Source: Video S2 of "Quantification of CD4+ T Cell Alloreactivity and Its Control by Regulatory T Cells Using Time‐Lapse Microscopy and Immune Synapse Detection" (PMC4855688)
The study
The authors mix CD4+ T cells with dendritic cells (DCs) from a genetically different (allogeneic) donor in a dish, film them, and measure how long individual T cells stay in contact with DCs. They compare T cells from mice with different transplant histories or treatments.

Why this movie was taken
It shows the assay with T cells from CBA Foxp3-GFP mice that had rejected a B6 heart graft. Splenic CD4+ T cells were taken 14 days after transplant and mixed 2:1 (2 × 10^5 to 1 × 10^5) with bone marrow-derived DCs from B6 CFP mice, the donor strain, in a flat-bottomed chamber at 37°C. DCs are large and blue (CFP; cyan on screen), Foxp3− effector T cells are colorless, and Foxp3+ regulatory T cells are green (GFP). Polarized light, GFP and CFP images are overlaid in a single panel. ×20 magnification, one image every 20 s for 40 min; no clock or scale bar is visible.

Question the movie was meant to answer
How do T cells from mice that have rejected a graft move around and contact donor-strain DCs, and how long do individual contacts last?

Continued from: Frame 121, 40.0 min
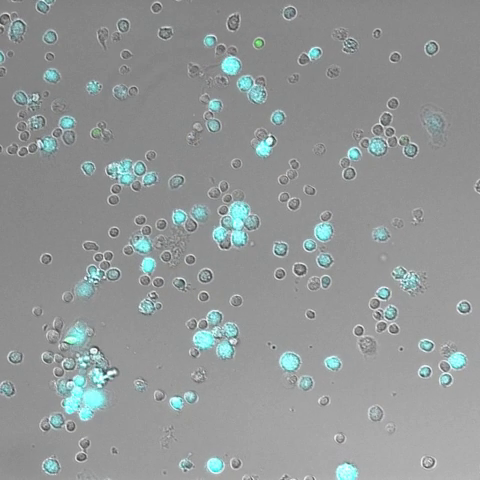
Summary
CBA T cells meet donor B6 DCs here through drift, adhesion and limited crawling. From 0.7 min, gentle flow carries loose cells in a shared direction. Adherent DCs brake them, so Foxp3− cells queue and pile up. Five Foxp3− cells crowd a small DC at 8.0 min, and most have left by 9.3 min. Others hold for 20 to 40 minutes, and the share of CFP-poor cells that stay put rises from about a quarter to nearly half.

Foxp3-GFP+ cells, probably Tregs, also vary. One leaves its DC around 4 min and another rests in a DC pocket for nearly ten minutes. A third crawls against the flow at 6.7 min and then apparently stays on one spread DC for about 33 minutes, still changing shape at 40.0 min. A second cell shares that DC until its GFP vanishes within 20 s at 30.3 min, leaving its body in place.

DCs extend and retract dendrites, move and cluster. Two probably die between 19 and 21 min and a third by about 34 min. Cells look rounder after about 11 min, partly because focus changes. Retention probably reflects integrin adhesion, shelter and possibly receptor signalling, but no reporter separates these.

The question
Partly answered. Most visible T cell displacement is drift, with occasional crawling such as the cell moving against the flow at 6.7 min. Contact times vary widely. Many Foxp3− touches last from under a minute to several minutes (8.0–9.3 min). Yet one Foxp3− cell stays beside a faint CFP+ DC from 0.0 to 40.0 min, another holds a DC from the start until about 20.5 min, and a third lodges between two DCs from about 15.5 min to the end.

The Foxp3-GFP+ crawler stays at least 33 minutes (6.7, 16.3 and 40.0 min). Another, beside the same small DC from the start, moves onto its edge near 21.5 min and stays there to 40.0 min, though its GFP fades from about 24 min.

In lymph nodes, T cells meeting strong cognate peptide mostly held DCs beyond 5 min and polyclonal cells for less (PMC6682365), but duration in this crowded dish need not mean recognition. The companion movie of CBA cells with no stated transplant also shows shared drift. From this movie alone, neither rejection history nor donor specificity can explain the durations.

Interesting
1. Long contacts occur in both subsets, and several stay mobile: cells slide round a DC without leaving. A sliding contact rather than a fixed synapse is possible; persistence is fairly certain, its cause is not. Track all T cells with dyes under no-flow conditions, adding calcium imaging, LFA-1 blockade and syngeneic or third-party DCs.

2. A Foxp3-GFP+ cell stays with a ruffled unlabelled partner from the start, and with unlabelled cells to the end, while its signal rises and falls. This could be cell–cell adhesion away from CFP+ DCs, or shared substrate grip. The association is likely, its meaning uncertain. Label the partners for CD4, CD11c and F4/80, and use z-stacks with a viability dye.

3. Three DCs lose CFP and become granular while neighbours stay bright, and one Foxp3-GFP+ cell loses GFP in a single 20 s step while still on its DC. Membrane failure is likely. Foxp3− cells touched two of the DCs beforehand, but killing is only a guess, and light damage could affect both cell types. Compare caspase and membrane-integrity dyes in DCs alone, with T cells, and with perforin or Fas-ligand blockade, while varying light exposure.

